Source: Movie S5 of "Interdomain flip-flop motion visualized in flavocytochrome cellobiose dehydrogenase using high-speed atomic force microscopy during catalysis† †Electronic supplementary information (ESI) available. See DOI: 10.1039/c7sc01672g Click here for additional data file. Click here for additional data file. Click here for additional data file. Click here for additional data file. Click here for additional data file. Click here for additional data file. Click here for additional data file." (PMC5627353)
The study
The authors image single molecules of cellobiose dehydrogenase from the fungus Phanerochaete chrysosporium (PcCDH). It has a FAD-containing dehydrogenase (DH) domain, which oxidizes cellobiose, and a heme-binding cytochrome (CYT) domain, joined by a long flexible linker. Deglycosylated enzyme carrying FAD but lacking heme is attached to heme fixed on a flat gold surface, so each molecule is held through its CYT domain.

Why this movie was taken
It is the highest concentration in a cellobiose series (0, 50, 100, 150 and 200 μM, plus a buffer-exchange movie). Here cellobiose is at 200 μM. There are no cells or fluorescent markers: colour shows surface height, presumably brighter for higher, and the bright rounded objects are taken to be anchored PcCDH. Single panel, 300 × 180 nm, axes in nm, 0.3 s per frame, printed clock 0 to 73.5 s.

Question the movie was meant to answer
How do individual anchored enzyme molecules look and behave over time at this substrate concentration?

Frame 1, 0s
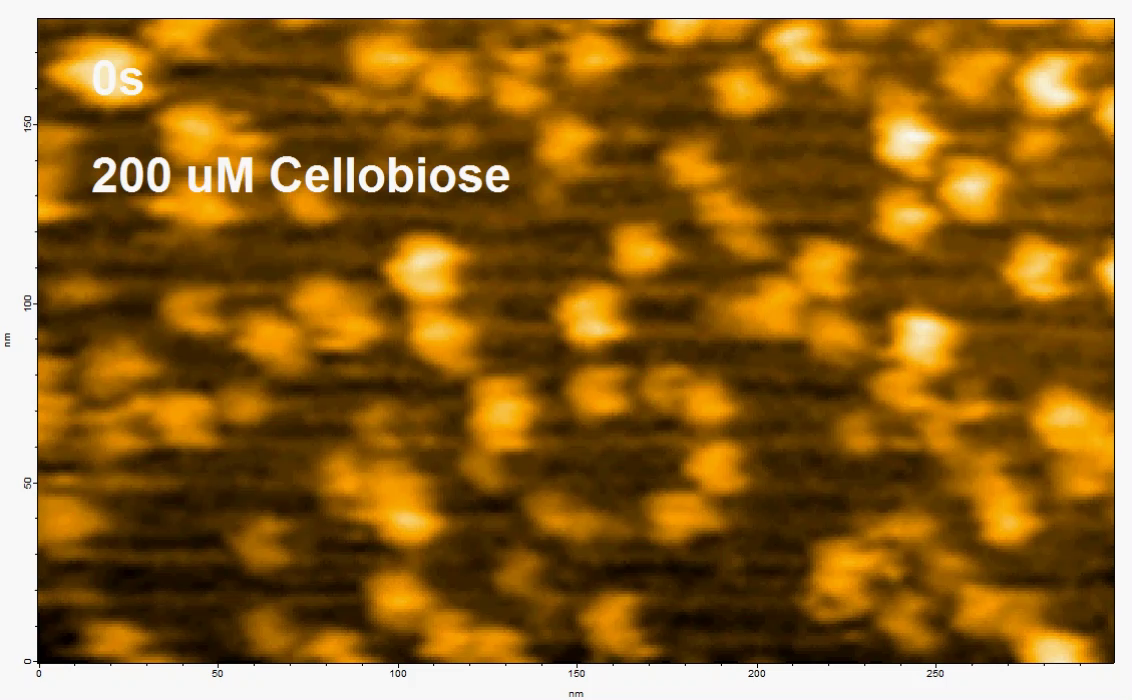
Cellobiose dehydrogenase couples sugar oxidation to electron export. From other work, the FAD in the DH domain takes two electrons from cellobiose, making cellobionolactone, and passes them one at a time to the heme in CYT, which in nature can reduce lytic polysaccharide monooxygenases. The flexible linker lets CYT dock against DH for this internal transfer and swing away to meet a partner (PMC4507011). Here the gold-bound heme should hold CYT, leaving DH as the freer part, so the movie can test whether molecules move or change height while substrate is supplied.

The enzymes already sit in 200 μM cellobiose at clock 0, above the Km of about 40–110 μM measured in solution (PMC7789494). That is probably enough to keep many DH domains reduced, but continued turnover also needs an electron acceptor, and topography does not report catalysis. Dozens of separate molecules dot the surface, mostly about 15–20 nm across, wider than a roughly 90 kDa protein should be, partly because the tip broadens them. Their heights differ: some stand tall, while others are low or blurred, which could reflect different DH orientations, motion during scanning or incomplete attachment. Several look elongated or two-lobed, as the close-up shows, but extended domains and neighbouring molecules cannot be told apart here. One frame cannot establish mobility; the following frames must show which molecules hold their place and shape.

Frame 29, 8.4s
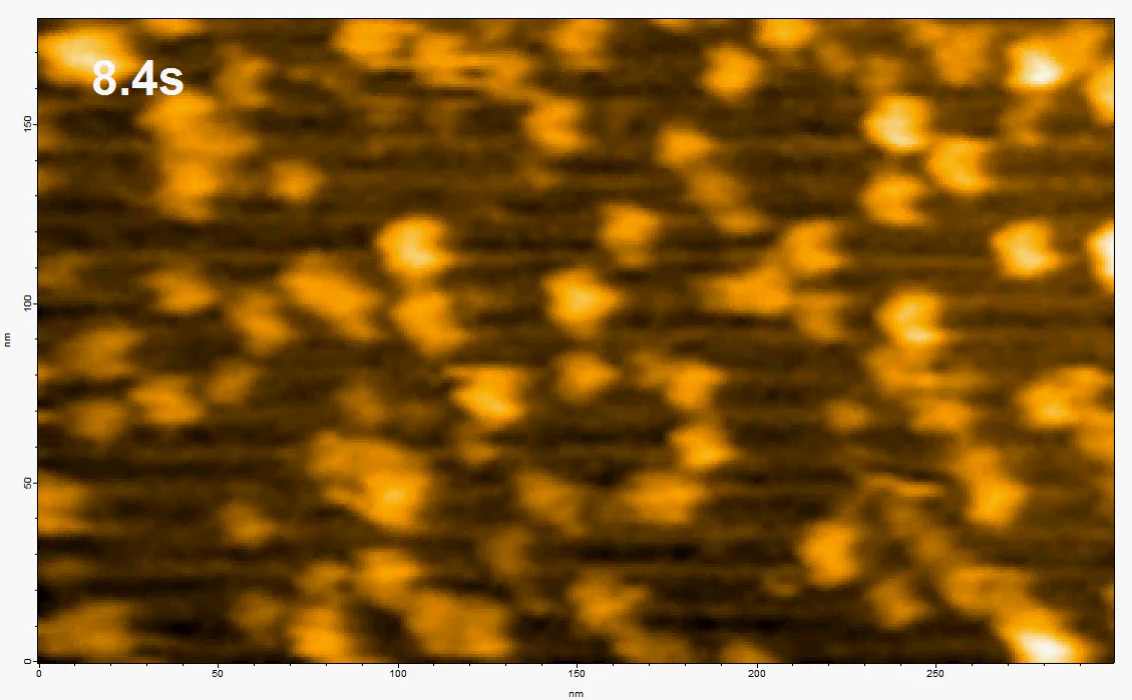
Most enzymes stay anchored while a minority show a restless, loosely held part, so mobility differs from molecule to molecule. The field shifts together by about 5 nm, which is stage drift, but the spacing between neighbours is largely kept, as expected if heme holds each CYT domain.

Against that fixed pattern, a molecule near the centre-left repeatedly shows a ragged, streaked edge beside a steady body, with a low lobe below it already in place at 0 s. Loose material beneath the tall protein right of centre alternates between broken streaks and lobes throughout. The pair near the right edge is fairly smooth at first, streaks toward its inner side at 5.4 s and then looks branched or C-shaped until 8.4 s. An enzyme at upper left also has streaks beneath it, and a ragged, ring-like neighbour at lower right becomes compact by about 4 s and is still compact at 8.4 s. The streaks mean something moved between successive scan lines, faster than one 0.3 s frame. The likely candidate is DH swinging on its linker, although loosely bound protein or tip pushing would look similar.

The enzyme from this fungus completes about 16–28 cycles per second in solution when an artificial electron acceptor is added (PMC7789494), which would blur within a frame. With oxygen alone a related CDH manages only about 0.04 per second (PMC3654988), so the turnover rate here is unknown. Motion cannot yet be tied to cellobiose from this movie alone.

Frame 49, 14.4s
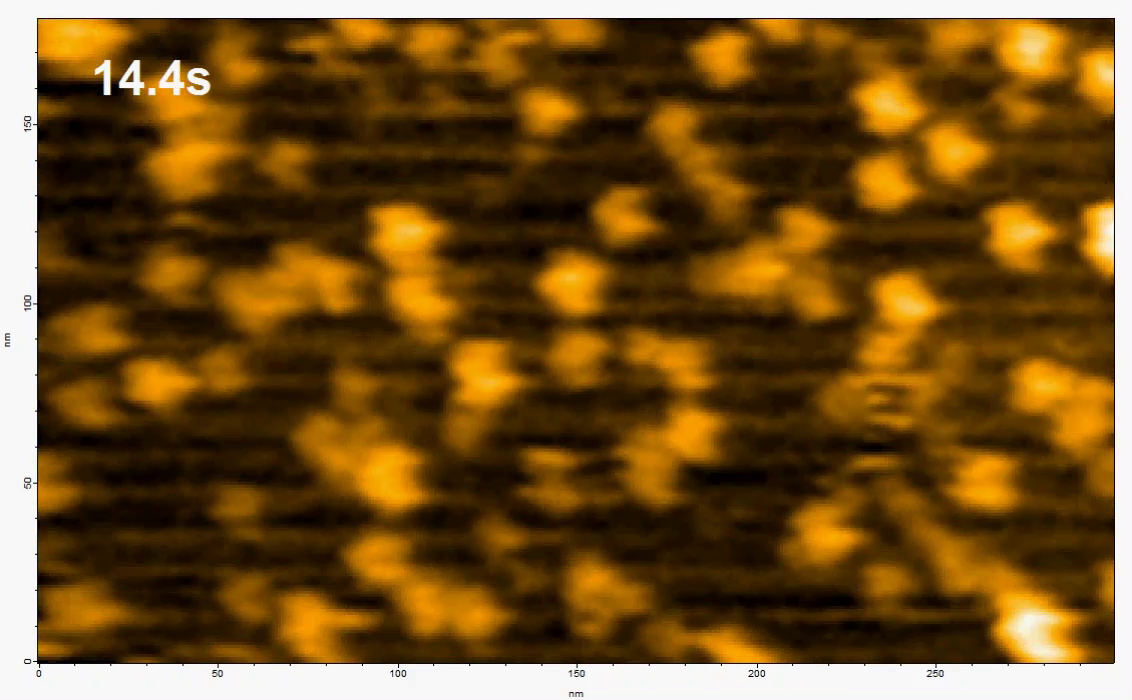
Mobility now looks intermittent within single molecules: a loose part moves, pauses and moves again while the body stays put. The edge of the centre-left enzyme is smooth at 9.9–10.5 s, roughens again at 10.8 s and near 12.3 s, and is mostly smooth by 13.5–14.4 s. The low lobe beneath its body, present from the start, becomes more plainly joined to the body at 13.5–14.4 s. Because that lobe keeps its place while the edge flickers, a neighbouring protein is at least as likely as an extended DH.

To its lower right, a low molecule breaks into stripes at 12.3 and 14.4 s but is small and whole at 13.5 s. The protein beside it stands upright at 10.5 s, is compact at 10.8 s, stands upright again at 11.1 s and has shrunk back by 11.4 s, so it probably flips back and forth within one or two frames rather than reorienting for good. The restless group farther right, which had partly settled, is striped again at 14.4 s.

Many tall molecules keep their spacing through another roughly 5 nm drift, so general detachment is unlikely. Quiet spells may mean DH is docked on CYT or resting on the surface. How they compare with catalytic cycles cannot be said, because the turnover rate on this surface is unknown.

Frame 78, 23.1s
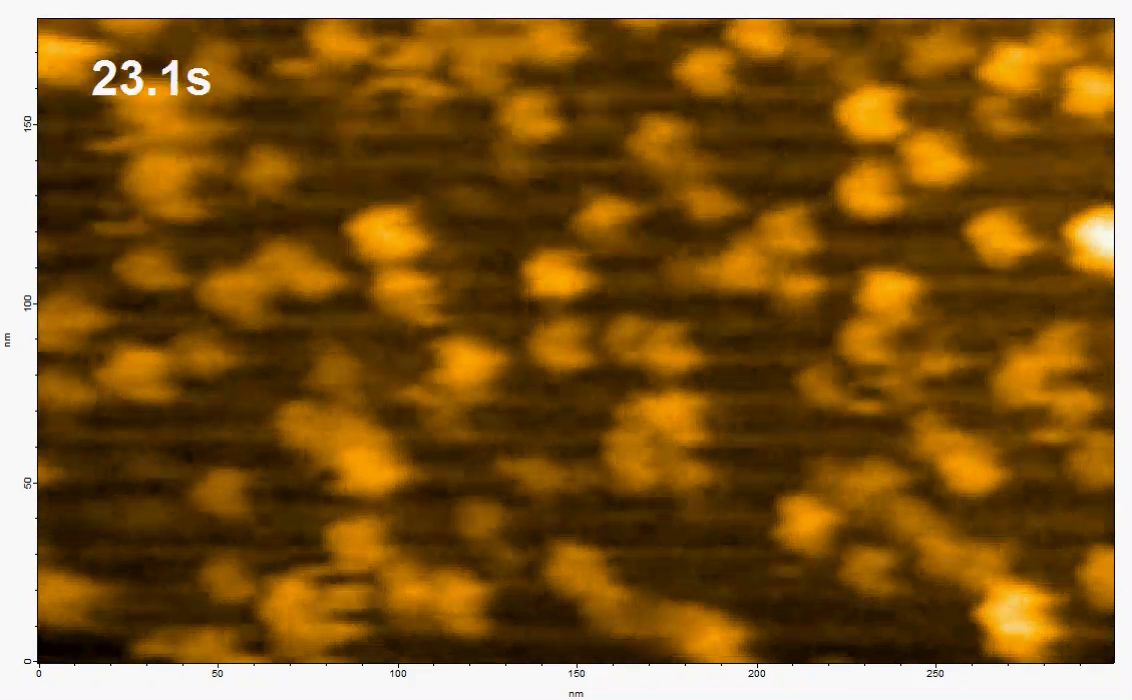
Mobility recurs in enzymes after quiet spells, so it looks more like a state a molecule enters and leaves than a fixed property of a few. The pair near the right edge, which had streaked and branched at 5–8 s, is smoother at 14.4 s, roughens by 18.6 s, streaks at 20.1–21.6 s and ends branched again. A molecule at lower left also becomes striped by 23.1 s.

The restless part on the right keeps changing shape beneath the same tall, steady protein: a broad patch at 15.9 s, diffuse at 17.4 s, broad again at 21.6 s, then a small lobe. This fits a tethered DH reaching several positions around its CYT anchor, though two or more crowded proteins could do the same. The centre-left enzyme keeps its low lobe throughout. Its upper side is joined to its upper neighbour at 15.3 s, at 20.1–20.7 s and at 22.5 s, and is clear of it at 17.1–18.9, 21.3 and 23.1 s, so this contact forms and breaks repeatedly.

The three tall molecules at upper right stay compact and keep their spacing, so the tip is not disturbing every enzyme, but it could still push weakly held domains.

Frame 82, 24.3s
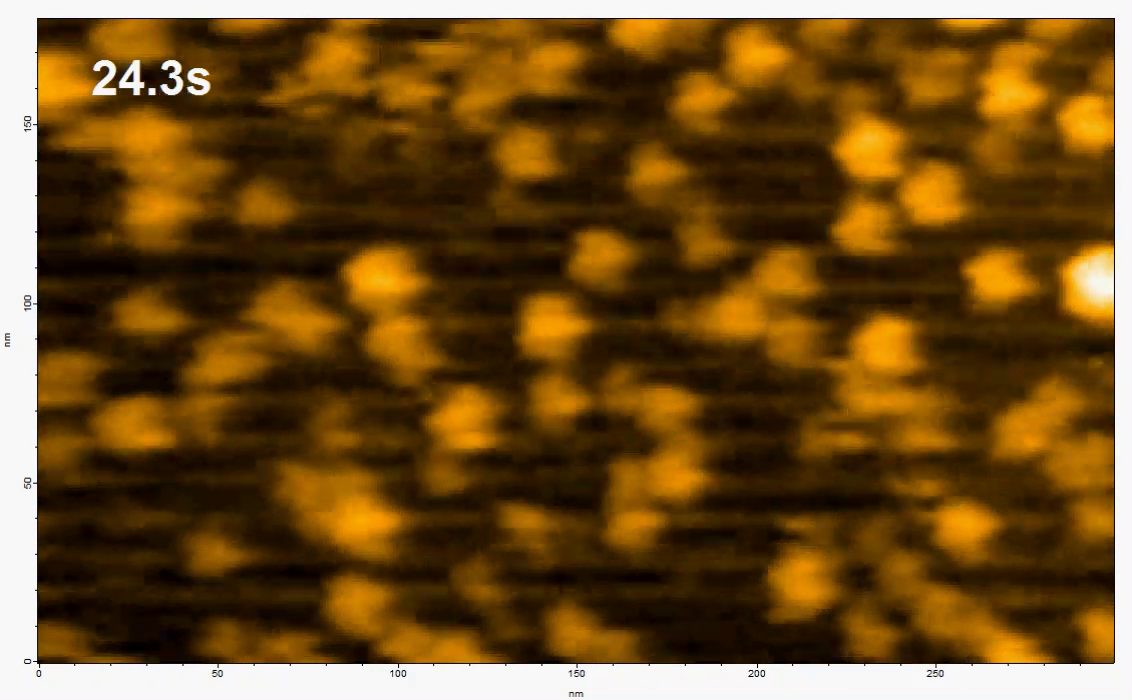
Loose parts now rearrange from frame to frame while the enzyme bodies beside them stay anchored. Beneath the tall steady protein right of centre, the restless part lengthens by 23.7–24 s into a low strand meeting a lobe of its lower-right neighbour. By 24.3 s the link is gone, leaving a broad, partly striped patch. The strand spans roughly 40 nm, probably too far for one DH on its linker, so I now favour parts of at least two proteins in brief contact over the single tethered DH suggested earlier.

The centre-left enzyme still has its low lobe at the same place, about 18 nm from the centre of the body, and only its outline varies between diffuse and compact. Such a fixed site fits a resting domain or a low neighbouring protein equally well.

The tall upper-right trio remains compact. The imaged area jumps along one direction, mostly in two steps at 23.4 and 24.3 s that together move all molecules by about 12–15 nm, and a jump during scanning distorts spacing, so small position changes cannot be read as protein movement.

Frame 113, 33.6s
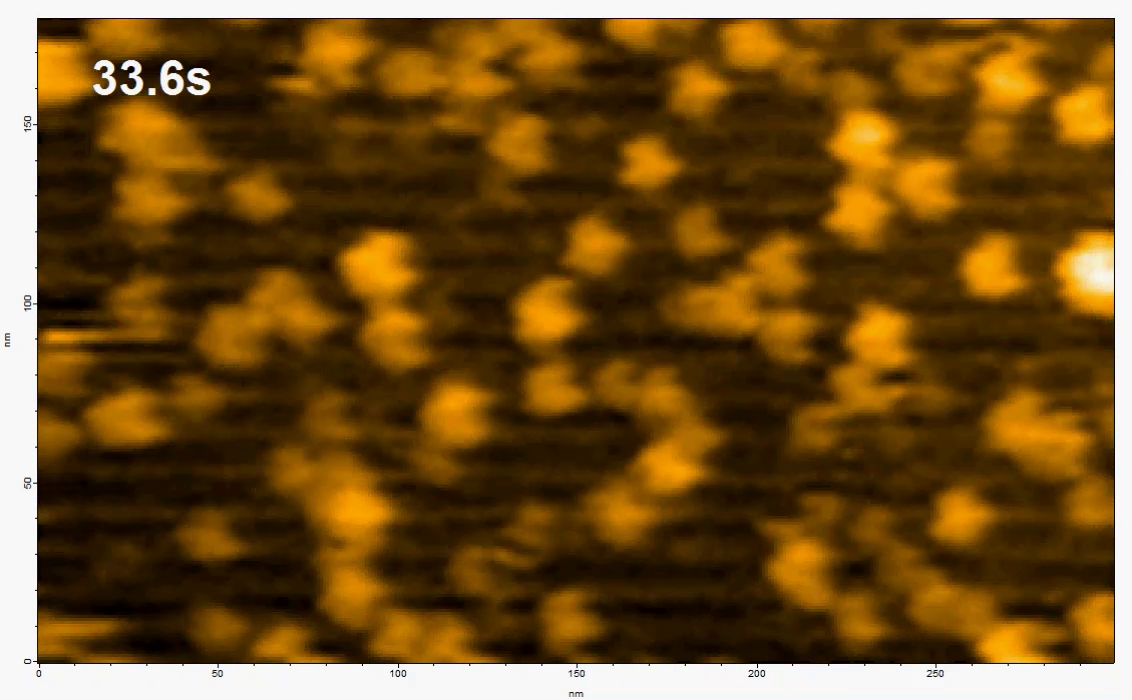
Even the firmly held enzymes turn out to have mobile spells. The lower member of the tall upper-right trio, compact until now, shows faint material toward its upper partner at 27.9–28.2 s, spreads sideways with a streaked edge at 28.8 s and is still intermittently ragged at 30.6–31.2 s. It is briefly joined to its right-hand partner at 33 s and is a separate body again by 33.6 s. The partners' own bodies change little, so a local cause such as a DH domain leaving its resting position is more likely than a field-wide disturbance, though tip contact remains possible.

Beneath the tall protein right of centre, the restless material resolves into two lobes at 27.3 s, merges diffusely at 28.8 s and shrinks to one small lobe by 32.1 s. The other lobe has nearly faded, probably through lowering, displacement or detachment. By 33.6 s the remaining lobe reaches toward a faint neighbour at lower left. Separable lobes strengthen the case for more than one protein here.

The centre-left enzyme keeps its low lobe, while its upper edge is joined to the upper neighbour at 27.9, 29.1 and 32.7 s and free in between.

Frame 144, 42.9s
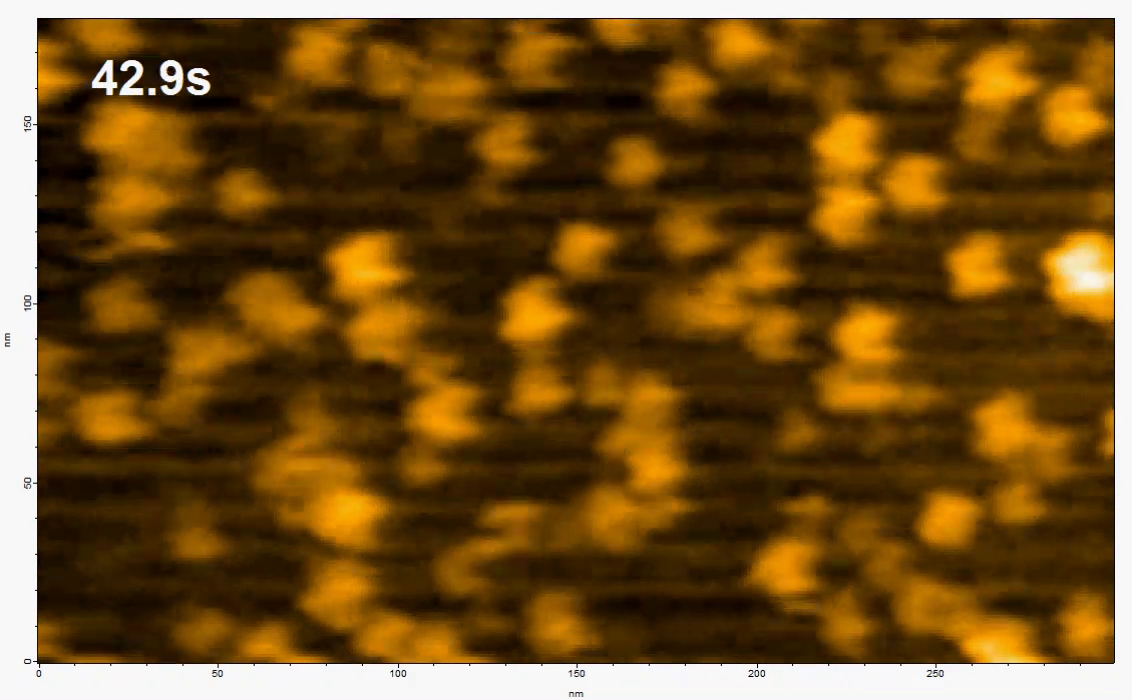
Protein now appears to come and go at individual sites, alongside the flexing of anchored molecules. Near the right edge, a low lobe appears by 36.6 s on nearly bare surface between a compact enzyme and another low molecule. Both are present until 38.4 s, but by 39.9 s the outer one is gone while the new lobe persists to 42.9 s. Drift carries the field inward there, so the loss is not simply a molecule leaving view. Weakly attached protein probably lands, shifts or detaches, although a DH domain lowering out of detection is possible.

Beneath the tall protein right of centre, the restless part spreads into a patch at 35.1 s, narrows to a lobe by 39.9 s, streaks at 41.4 s and is a flat bar at 42.9 s. This return to broad and compact shapes suggests a few favoured arrangements, not progressive loss.

The upper-right trio stays largely whole, and the centre-left enzyme streaks along one edge at 36.6 s without losing the low lobe beneath it, so anchoring outlasts these rearrangements.

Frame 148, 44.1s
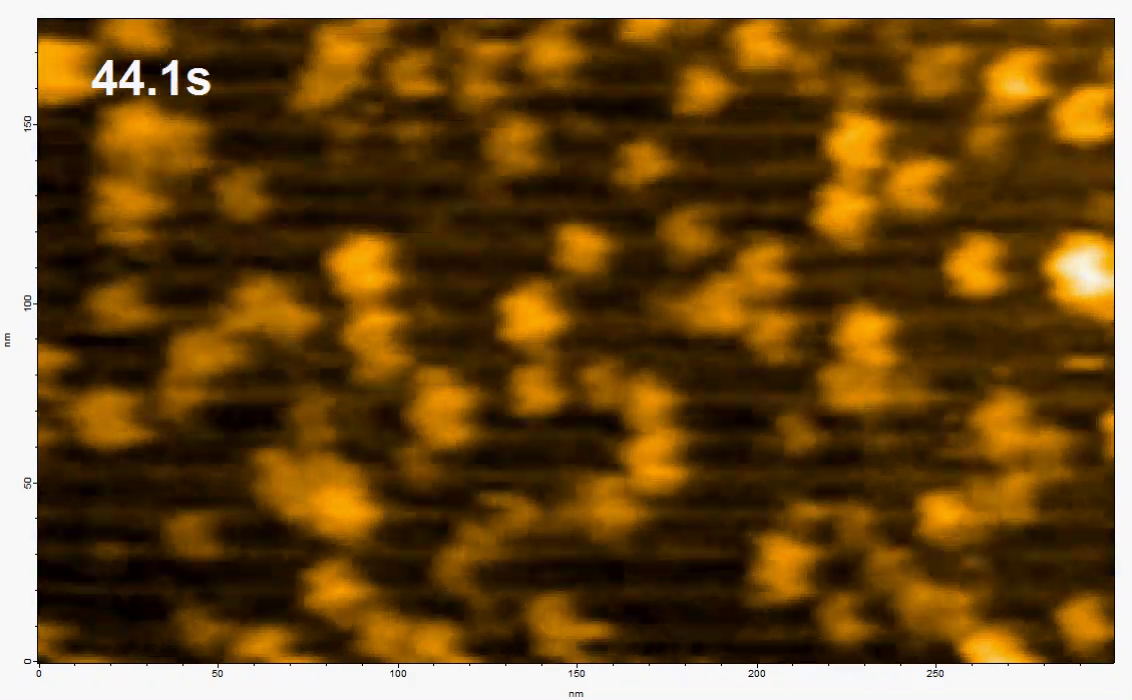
The anchored enzymes keep flexing, and some excursions last only about half a second. Near the centre, a column of protein separates into an upper piece and a streaked lower one at 43.2 s, is still streaked at 43.5 s, rejoins by 43.8 s and stands as two neat lobes at 44.1 s. A DH domain swinging out and settling back would fit, but so would two touching neighbours that the tip nudges apart.

The protein above the centre-left enzyme, which reached down to it at 42.9 s, is separate and broad at 43.2 s, then stands upright from 43.5 to 44.1 s, so this rearrangement lasts longer. The centre-left enzyme holds its low lobe.

Near the right edge, the lobe that appeared earlier widens toward the compact enzyme, consistent with loosely held protein. These excursions are several times longer than the roughly 0.04–0.06 s per cycle of the fungal enzyme in solution with an added electron acceptor (PMC7789494), and the rate on this surface is unknown, so they cannot be matched to catalysis.

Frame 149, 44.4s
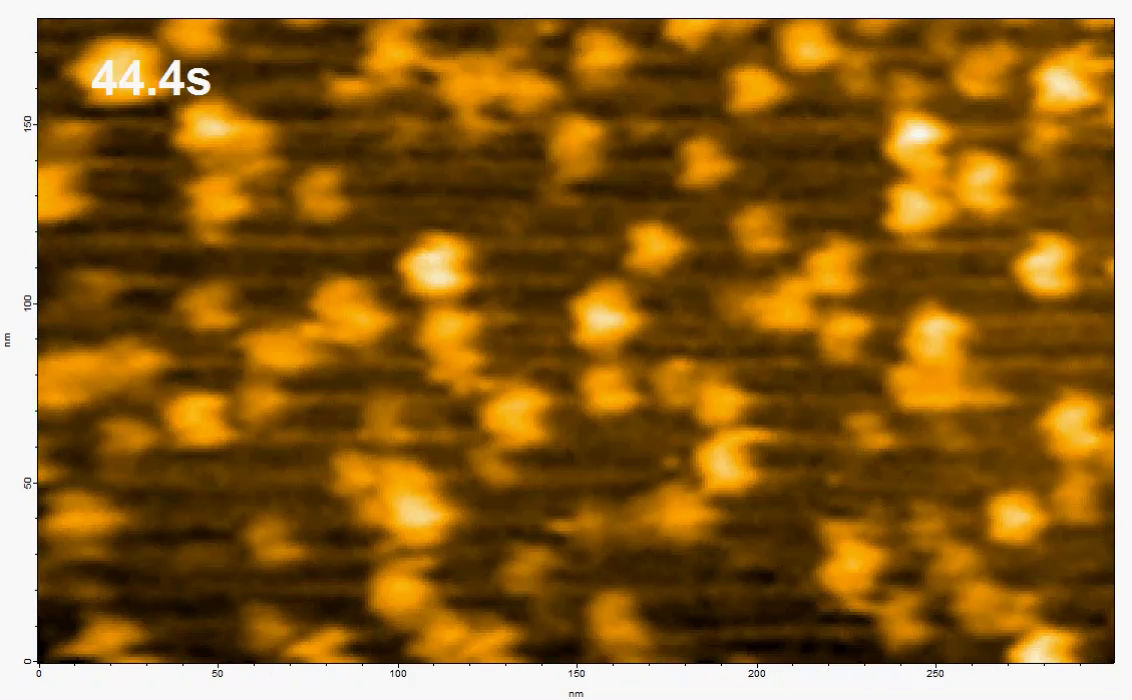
Most enzymes keep their arrangement while a few loose parts change within one 0.3 s frame. The imaged area jumps by about 20 nm, carrying all the molecules along together, so this is not protein migration. The very tall object at the right edge leaves view as everything else brightens, probably because the height scale was reset. I therefore do not read the brightening as DH domains rising.

Relative to their neighbours, real changes are modest. A low, curved strand below centre breaks into a small lobe and a separate streaked piece, as expected if weakly held protein or a flexible domain moved during the scan. The centre-left enzyme keeps its low extension, and its upper neighbour now sends a thin tail toward it, close to where they joined earlier. Beneath the tall protein right of centre, the restless part flattens and trails sideways. Near the right edge, the low lobe pulls clear of the compact enzyme, so that approach was reversible. The large jump may have distorted some of these shapes.

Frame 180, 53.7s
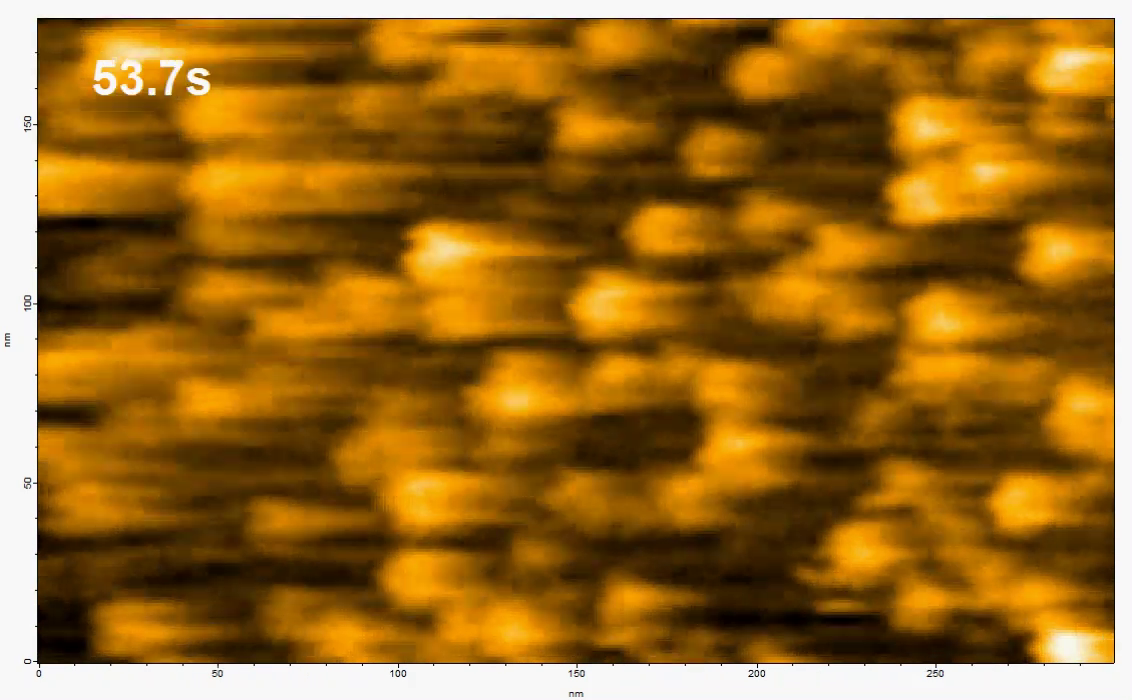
The enzymes stay anchored while low, mobile pieces keep moving among a few recurring arrangements. The centre-left enzyme roughens along its upper-left edge at 45.9–47.4 s, just as its upper neighbour loses the tail it had sent toward it. By 50.7–52.2 s the neighbour is elongated again and the centre-left enzyme has a mostly smooth body with its low lobe. One loose piece passing between the two would fit, as would two DH domains moving separately, so I cannot assign it to either molecule.

The strand below centre becomes a lobe, a flat bar and a lobe again. The restless part beneath the tall protein right of centre alternates between a bar with a trailing edge at 44.4 and 49.8 s and a rounder patch at 47.1 and 51.3 s. Both reverse, with no sign of progressive loss.

At 53.7 s nearly every molecule trails the same way, most strongly on the left, probably because the tip stopped following the surface closely, so these tails are not extended DH domains. Most bodies keep their relative places, which argues against mass detachment.

